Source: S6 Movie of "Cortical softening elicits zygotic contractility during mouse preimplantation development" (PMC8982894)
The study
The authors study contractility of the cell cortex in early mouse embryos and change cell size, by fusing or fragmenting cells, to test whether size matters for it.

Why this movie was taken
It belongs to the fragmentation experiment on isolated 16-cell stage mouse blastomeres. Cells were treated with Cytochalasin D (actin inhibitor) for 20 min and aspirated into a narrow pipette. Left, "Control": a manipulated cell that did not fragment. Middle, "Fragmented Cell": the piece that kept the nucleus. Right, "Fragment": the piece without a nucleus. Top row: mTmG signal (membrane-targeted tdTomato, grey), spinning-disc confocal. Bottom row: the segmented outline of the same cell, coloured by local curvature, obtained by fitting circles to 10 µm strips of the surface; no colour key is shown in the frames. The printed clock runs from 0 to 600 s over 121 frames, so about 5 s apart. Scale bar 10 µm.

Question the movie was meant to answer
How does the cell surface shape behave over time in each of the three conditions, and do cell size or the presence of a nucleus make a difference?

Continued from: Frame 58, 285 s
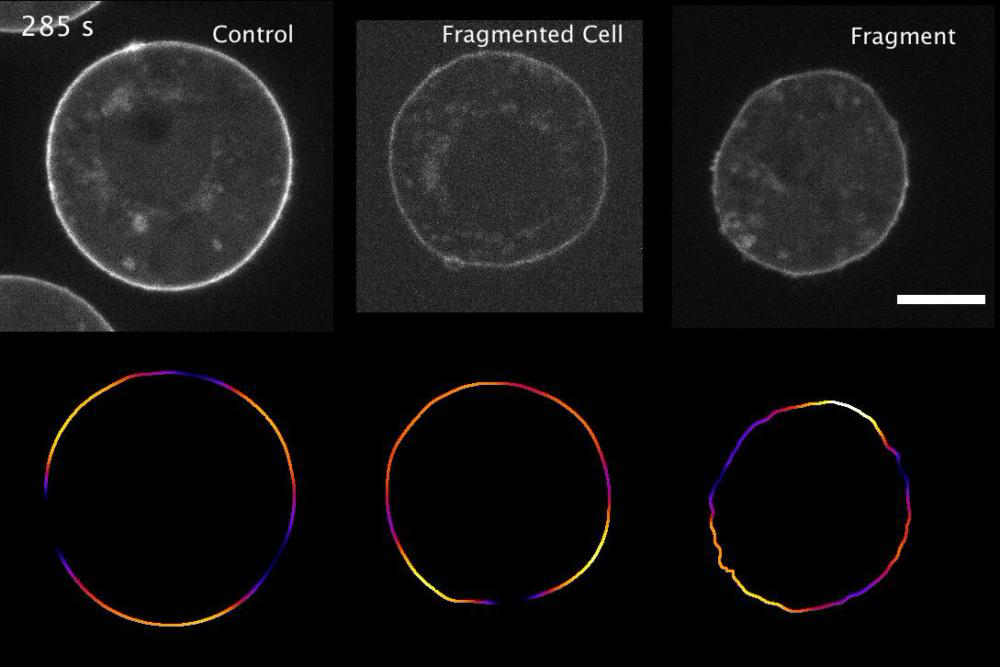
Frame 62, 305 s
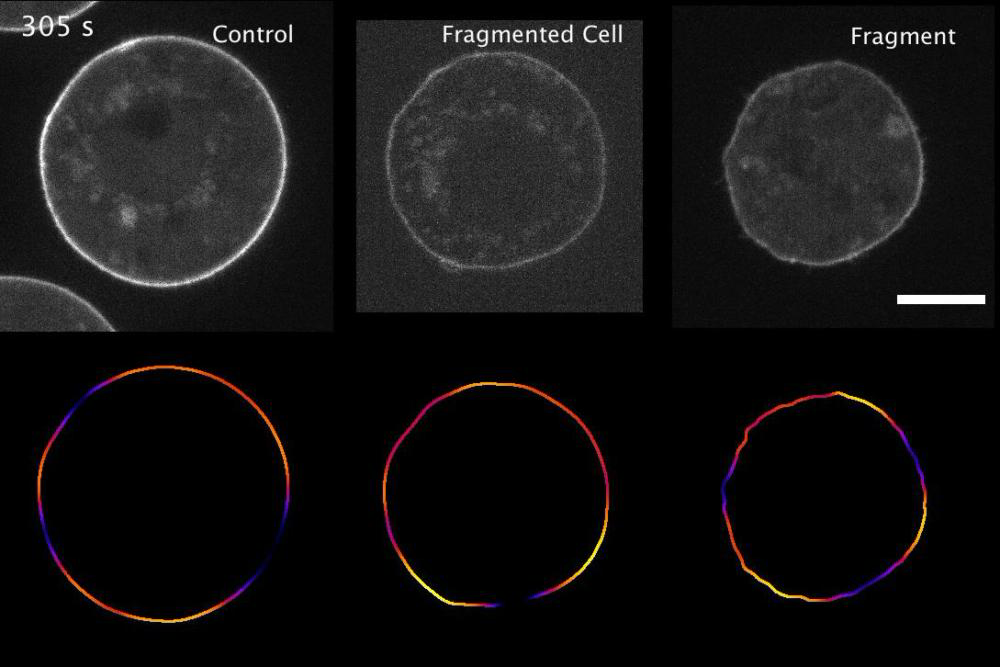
The control moves its contraction from the top to the upper near shoulder. The top regains curvature by 295 s, and by 300–305 s the shoulder has flattened in its place, about 14 µm round, in the sense first seen at 185 s. The internal membranes do not turn with it. A wave probably crossed, but the flattening nearly vanished in between, so a fresh local contraction is also possible. The near flank partly relaxes in place while the lower far arc stays flat, so the cortex is again not carrying one coherent wave.

The nucleated piece mostly holds its shape, with its base flat between two bulges, perhaps a sustained contraction; its upper near shoulder flattens slightly.

The enucleated fragment relaxes its sharp upper far bulge as the upper near flank rounds up. A new far-flank corner sharpens as the lower far side flattens, probably pushed out by cytoplasmic pressure. Its internal membranes rearrange as it drifts, so rolling could contribute to these changes.

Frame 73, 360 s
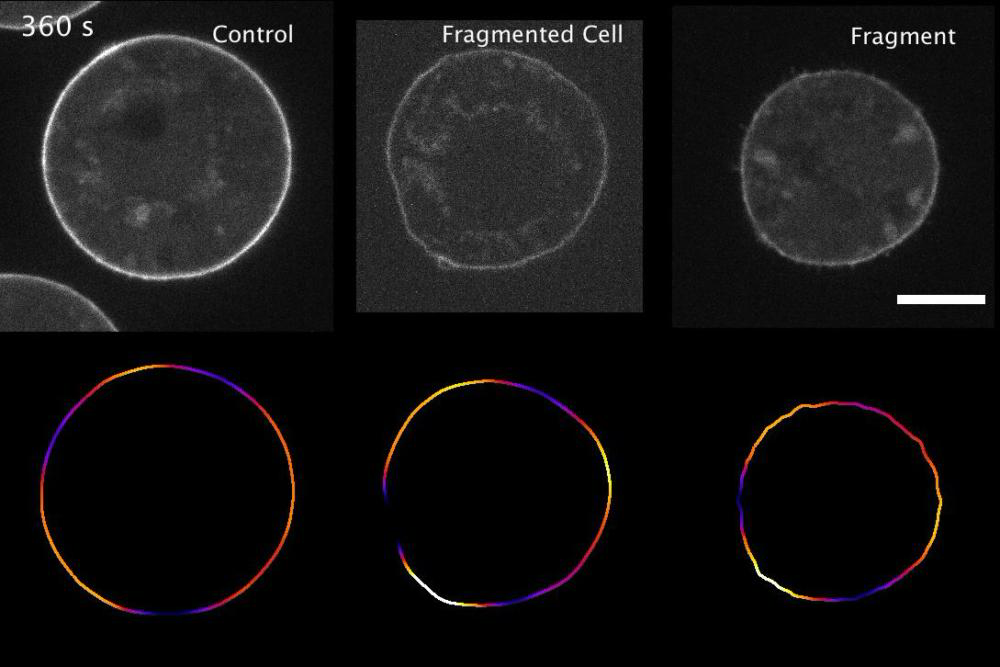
The control resumes travelling contraction in the sense first seen at 185 s. Its lower far flattening weakens as it climbs to the far flank by 325 s, deepens at the far shoulder by 340 s and approaches the top by 360 s, about 20 µm round in 55 s. Internal membranes turn only about 2 µm, so a wave through the cortex is likelier than cell rotation. The base flattens separately from 325 s. The near-shoulder arc stays flat, but the small peak reappears beside it until 350 s, exaggerating the flattening.

The nucleated piece contracts its near flank again from about 320 s, roughly 115 s after its last onset there. The far shoulder flattens too, and the far flank bulges between contracted stretches; both arcs stay nearly in place.

The enucleated fragment gives its clearest travelling deformation. A rounder stretch moves from the upper far side down to the far flank, about 12 µm in 45 s, and the lower far flattening ahead of it, deepest at 335–345 s, shifts about 6 µm toward the base by 360 s, both in the sense opposite to the control's. Its internal membrane patches stay within about 3° of their places, so in-plane rolling cannot account for this; a wave can probably travel without a nucleus. Its upper near side bulges sharply at 315 s and then relaxes, while the near flank stays flat.

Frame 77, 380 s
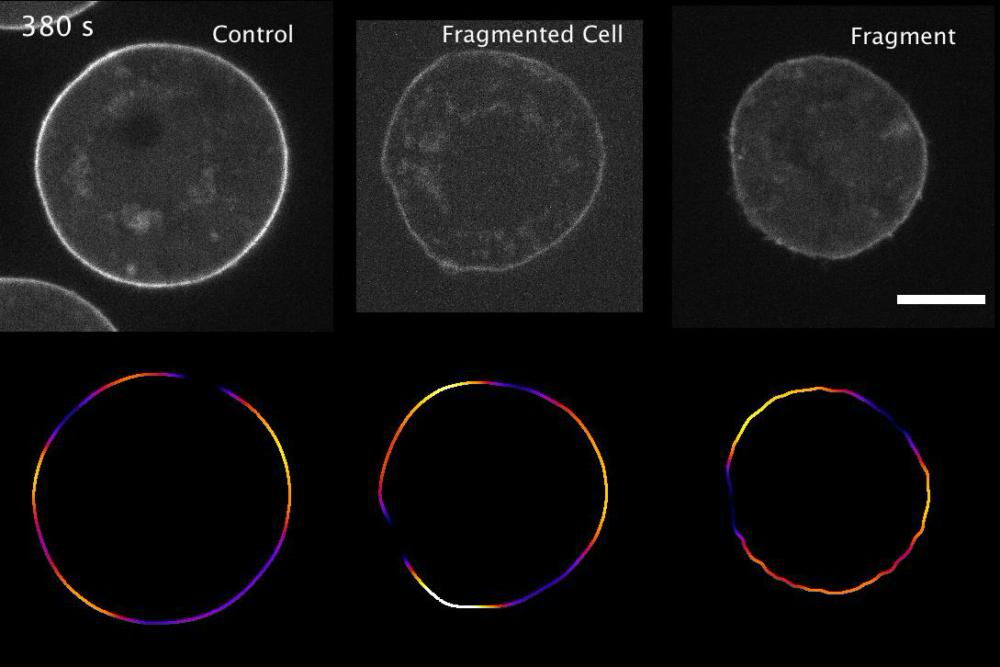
The control contracts its lower far flank again: flattening spreads from the base up that side from 365 s and covers most of it by 380 s, about 75–100 s after its last episode there, which supports repeated pulses. The flattening near the top deepens almost in place, so the travelling contraction slows there while the far flank bulges beside it.

The nucleated piece shows slow, concerted travel. Its far-shoulder flattening moves about 3 µm toward the top, and the base and near-flank arcs shift a few micrometres in the same rotational sense. Internal membranes hardly turn, but the attached vesicle shifts about 1 µm, so slight surface rotation may contribute.

The enucleated fragment relaxes its lower near corner and the flattening at its base, then contracts elsewhere. Its upper far flank flattens from 370 s and is nearly straight by 380 s; its near flank eases and flattens again, with a bulge above it. The late loss of internal membrane patches suggests tilting, but the flattening began earlier.

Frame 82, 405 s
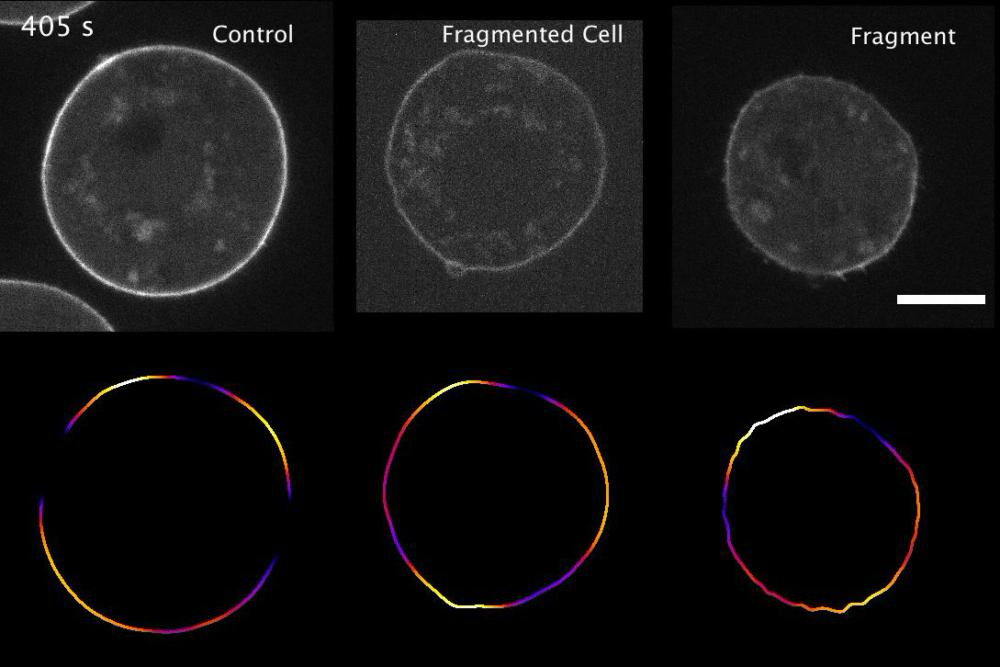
The control sends two contractions around its surface at once in the sense first seen at 185 s, its most concerted travel so far. Flattening leaves the near shoulder and reaches the near flank, roughly 4–6 µm away, while the lower far flattening climbs about 6 µm to the far flank, and the base rounds up behind it. Internal membranes barely turn, favouring waves through the cortex over cell rotation. The top arc stays put, however, so the whole pattern does not rotate; the near shoulder, now relaxed beside it, bulges sharply, probably under cytoplasmic pressure.

The nucleated piece relaxes its near flank gradually, about 80 s after contraction began there, and the bulges beside it soften. Its far-shoulder and lower-far arcs persist nearly in place, so relaxation is local.

The enucleated fragment holds its upper far contraction while the near flank flattens at 385–390 s, then eases. The tight bulge between them persists. Internal membrane patches reappear as it drifts, so tilting may contribute.

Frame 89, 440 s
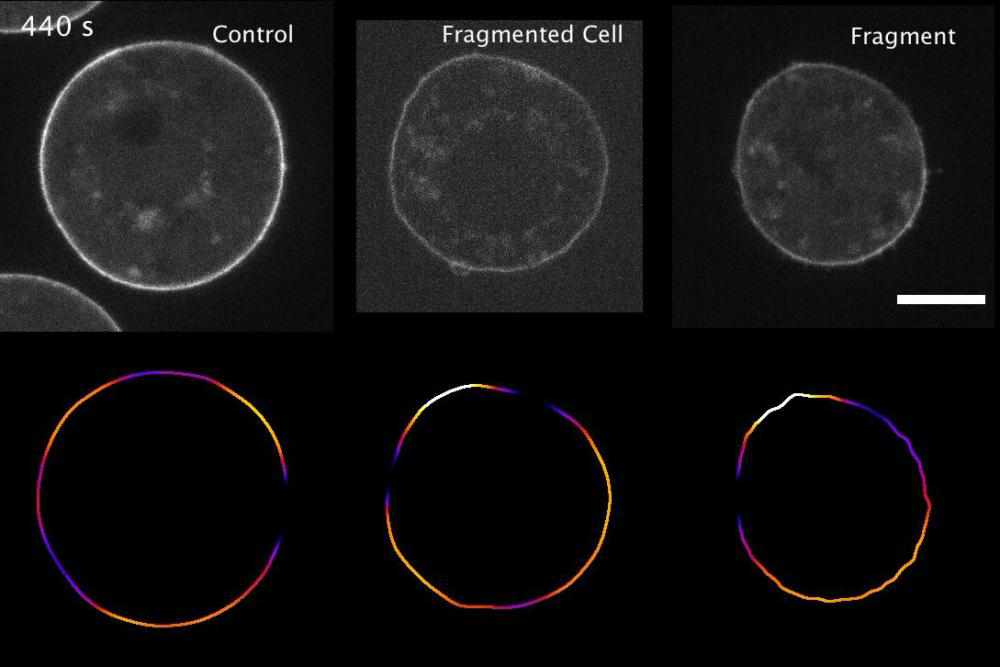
The control hands a contraction on while the others weaken or stay put. Its near-flank flattening holds in place until about 430 s, then fades within 10 s as a new flattening appears on the lower near side, about 10 µm further round in the sense first seen at 185 s. Both are briefly shallow at 435 s, so this is either a very fast passage or a fresh contraction next door, not a steady slide; internal membranes turn slightly the other way, so rolling does not explain it. The top arc weakens and shifts toward the near shoulder, but the far-flank arc persists; the far shoulder between them bulges until about 420 s, then softens.

The nucleated piece also hands contraction on along its near flank: the lower flattening fades by 420 s as a shallow flat stretch about 8 µm higher, already present at 405 s, deepens in its place. The lower-far arc shifts about 2–3 µm toward the base. The attached vesicle moves only about half a micrometre, so surface rotation explains little. The top bulges sharply between contracted stretches.

The enucleated fragment sustains two contractions. Its near flank flattens further, and its upper far flattening deepens until 420–430 s, then spreads down the flank as it eases. A protrusion distorts basal curvature at 415–420 s, and shifting internal membranes leave rolling possible.

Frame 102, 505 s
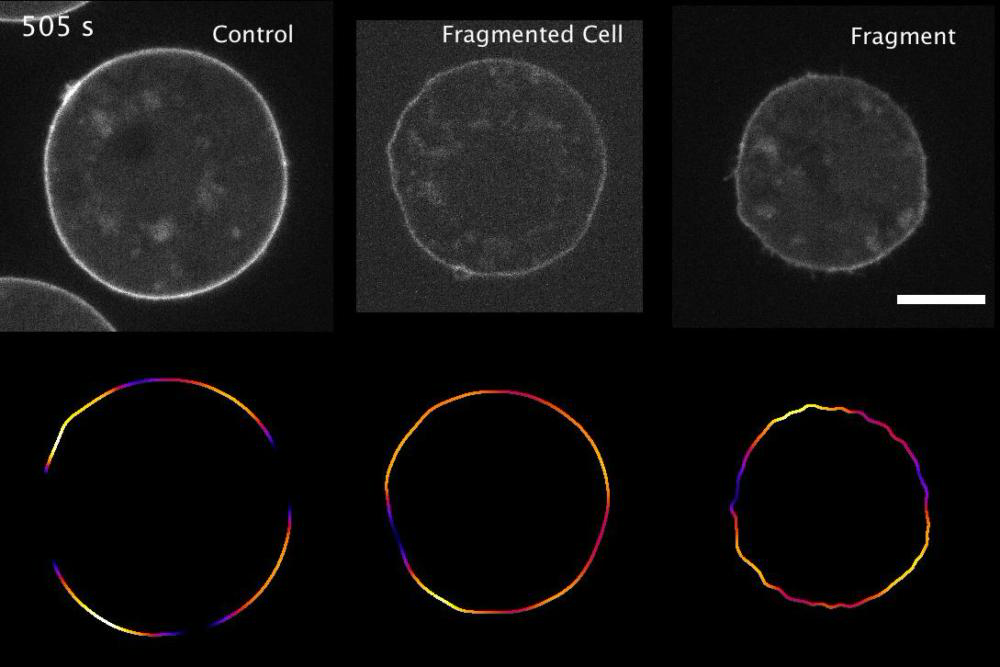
The control relaxes and then contracts again. Its far-flank flattening slides to the lower far side, about 8 µm, from 445 to 455–460 s, opposite to the sense first seen at 185 s, and the lower near arc weakens; by 470–475 s flattening remains mainly at the base, where the two arcs may have met. Arcs closing from opposite sides cannot be whole-cell turning, although the cell does turn about 13° between 460 and 500 s, carrying the small peak and internal membranes some 3 µm toward the near side. That peak, now at the near shoulder, has grown into a membrane-rich bump, so curvature there is unreliable. From 485 s the near flank and far shoulder flatten, strongly by 505 s, and the lower near side bulges sharply, probably under cytoplasmic pressure.

The nucleated piece relaxes its near-flank and far-shoulder arcs, while its far flank flattens mildly from about 455 s, most at 470–480 s, and recovers. It is nearly even by 495 s, and within 10 s its lower near flank flattens and a corner forms above, suggesting a new pulse after a quiet phase.

The enucleated fragment stretches into an oblong at about 480 s, its long axis roughly 15% longer than its short one, as its upper far and near sides flatten; by 500 s it is nearly round again. This is strong contraction and relaxation without a nucleus. The upper far flattening shifts down the far flank as it eases, possible travel, though protrusions and drift leave rolling possible.

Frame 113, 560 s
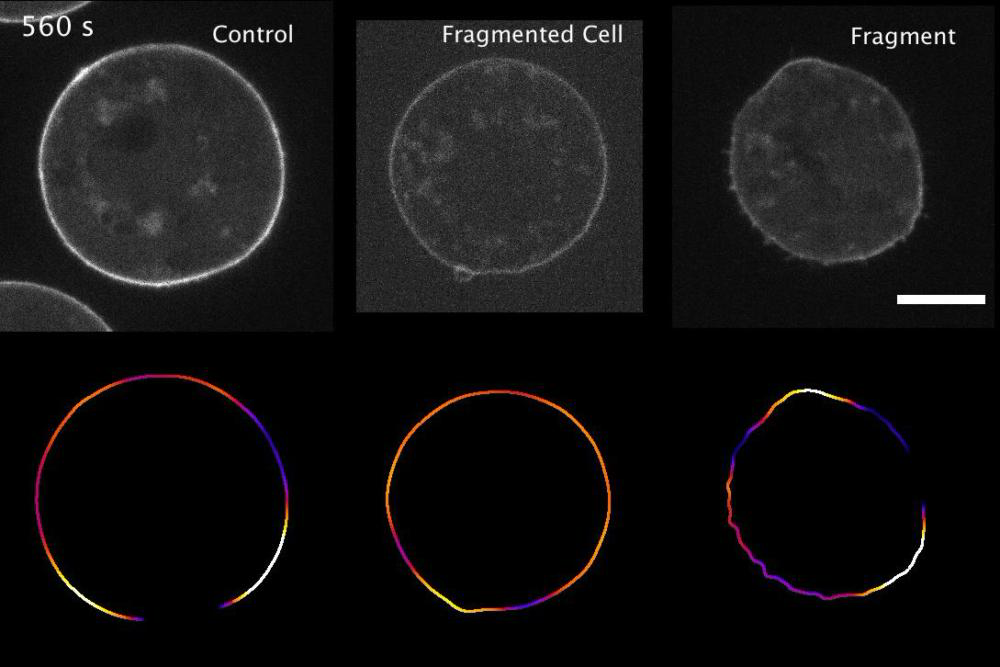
The control redirects its contraction. Its far-flank flattening climbs to the far shoulder, about 8 µm in 25 s, in the sense first seen at 185 s. It holds there until about 540 s, then weakens and slips back by 560 s. Internal membranes barely turn, so a wave through the cortex is likelier than rotation. The near flank gradually relaxes, about 75 s after it began contracting. From 540 s the base flattens strongly and the lower far flank bulges beside it, probably under cytoplasmic pressure.

The nucleated piece completes its new pulse: its lower near flank is flattest at about 510–515 s and rounds up in place by 550–560 s. Curvature at its base is unreliable beside the attached vesicle.

The enucleated fragment contracts strongly again without a nucleus. Both upper flanks flatten progressively, the far one most, while the top and lower far side bulge sharply, making it oblong by 560 s, about as much as at 480 s. Internal membrane patches fade, so tilting may contribute, but the deformation builds steadily over about 45 s.

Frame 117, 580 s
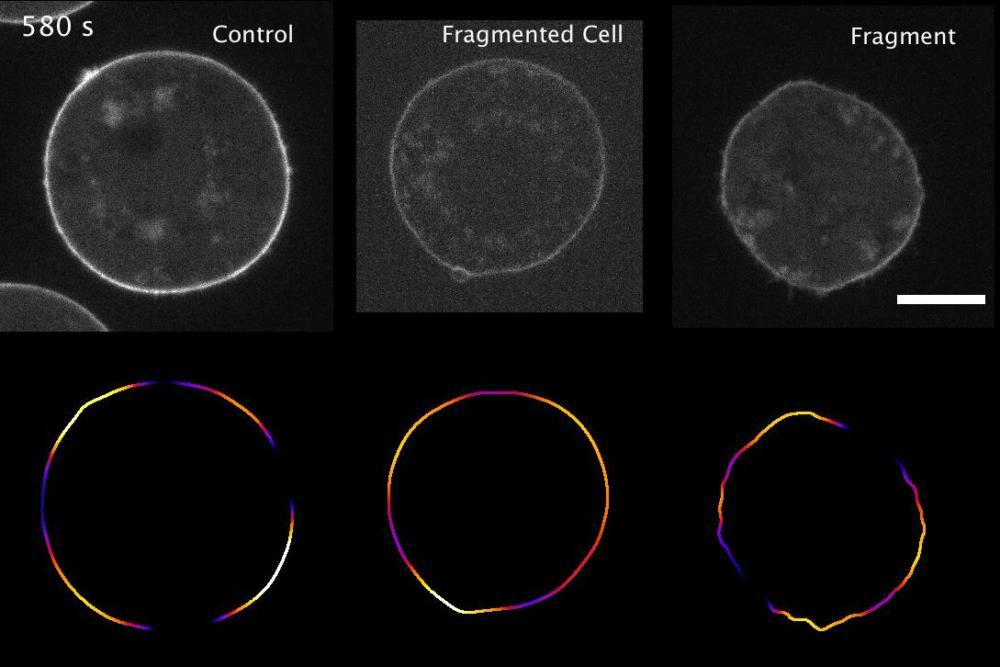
The enucleated fragment relaxes its second oblong deformation and redistributes contraction. Its top and lower far bulges soften, especially from 570 s, so it loses its elongation. The upper near flank regains curvature as the lower near flank flattens, nearly straight by 580 s; the upper far flattening shifts about 4 µm toward the top in the same rotational sense. The top bulge stays in place, arguing against in-plane rotation, but internal membrane patches appear as it drifts, so tilting could contribute.

The control contracts its near flank again from about 570 s, roughly 85 s after the previous onset there, supporting repeated pulses. The top flattens too, beside a growing bump that exaggerates near-shoulder curvature. The base stays flat. The far-shoulder flattening fades by 575 s, then the far flank flattens abruptly at 580 s, too briefly to establish a pulse or a wave.

The nucleated piece stays mostly even, probably between pulses, with slight flattening at its top. Its sharp lower corner is distorted by the attached vesicle.

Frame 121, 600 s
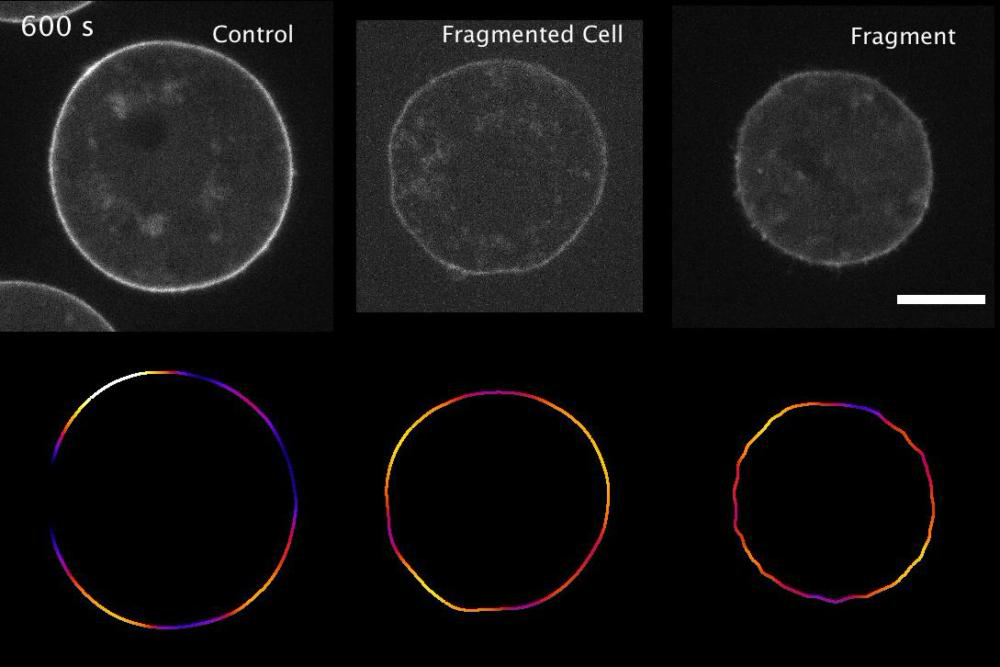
The enucleated fragment relaxes toward a round shape, so its cortex ends the recording by releasing tension without a nucleus. Its lower near flank regains curvature by 590 s and its top bulge softens; the upper far flattening narrows and shifts about 3 µm closer to the top, continuing its earlier direction. Internal membranes and basal protrusions fade and the outline shrinks slightly, so tilting or a focus change could contribute.

The control contracts its near flank more strongly from 590 s while its base and lower far bulge relax. The near shoulder still bulges at 600 s although the bump has faded, so that curvature was more than an artefact. Its far-flank flattening persists before easing, so it was not just a momentary change.

The nucleated piece stays quiet; its lower corner softens mainly as the attached vesicle blurs.

Overall, neither full volume nor a nucleus is needed for repeated deformation. Periodicity and travel remain least certain in the fragment, and one example per condition cannot establish equal rates.

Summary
Each cell or piece is enclosed by a membrane over a cortex in which myosin II probably pulls on actin. Where contraction rises, the surface presumably flattens and cytoplasmic pressure bulges less contracted stretches; myosin itself is not shown.

All three deform and relax repeatedly. The control sends flattened arcs round its surface mostly in one rotational sense: far shoulder to top at 85–110 s, far flank to top at 125–180 s (about 16 µm), and lower far side to near the top at 305–360 s (about 20 µm). They reverse at 230–245 s and close on the base from both sides at 440–470 s. The cell also rolls in plane, by about 20° back between 225 and 260 s and about 13° forward at 460–500 s, but the long arc movements exceed this. The nucleated piece bulges its far flank at 25–30 and 110–115 s and flattens its near flank at about 145, 225, 345 and 510 s, with quiet phases between and little travel, ending quiet.

The enucleated fragment shifts its flattening between flanks from 55 s, becomes nearly even at 210 s and contracts again by 230 s. A rounder stretch travels about 12 µm down its far flank at 315–360 s without its interior turning. It becomes oblong at 480 s and again at 560–570 s, rounding up by 500 and 600 s.

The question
The movie answers this partly. It clearly shows that neither full volume nor a nucleus is needed for repeated surface deformation: the fragment, at about half the control's volume, relaxes at 210 s, deforms at 285, 405, 480 and 560 s, and relaxes by 600 s. Local curvature recurs most strongly at about 80–105 s in the control. The nucleated piece, at about two thirds of the volume, recurs at about 90–105 s and also near 140–150 s. The fragment shows no single preferred period, although its two oblong phases lie about 85 s apart; protrusions, drift and possible tilting blur its outline. Travel is best supported in the control (180 and 360 s) and is supported once in the fragment (315–360 s), at roughly 0.3–0.4 µm/s in both. One example per condition and no colour key prevent comparison of rates or amplitudes; no size effect on period is evident.

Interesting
1. The control's arcs reverse, stall and move in opposite senses (245, 285 and 445–470 s). Rolling of the cell adds to the reversal at 245 s but cannot make arcs move in opposite senses. Several contraction sources may compete, or a three-dimensional wave may cross one optical plane. I am fairly sure of the reversals, not the cause. Fast volumetric imaging of myosin II and active RhoA could separate these.

2. The fragment keeps fine protrusions from 0 to 600 s, whereas the other two are smoother. It may have inherited microvillus-rich apical cortex or excess membrane. The difference is clear here, but could be specific to this fragment. Ezrin and apical-marker imaging before and after fragmentation, across many pairs, would test it.

3. The fragment keeps its near flank largely flat from about 290 to 450 s and its upper far side from about 380 to 485 s, longer than most arcs in the control. Its cortex may release tension more slowly, or still be recovering from the drug. Confidence is low, because tilting could contribute. Compare myosin turnover and pulse duration in enucleated and size-matched nucleated pieces at set times after washout.

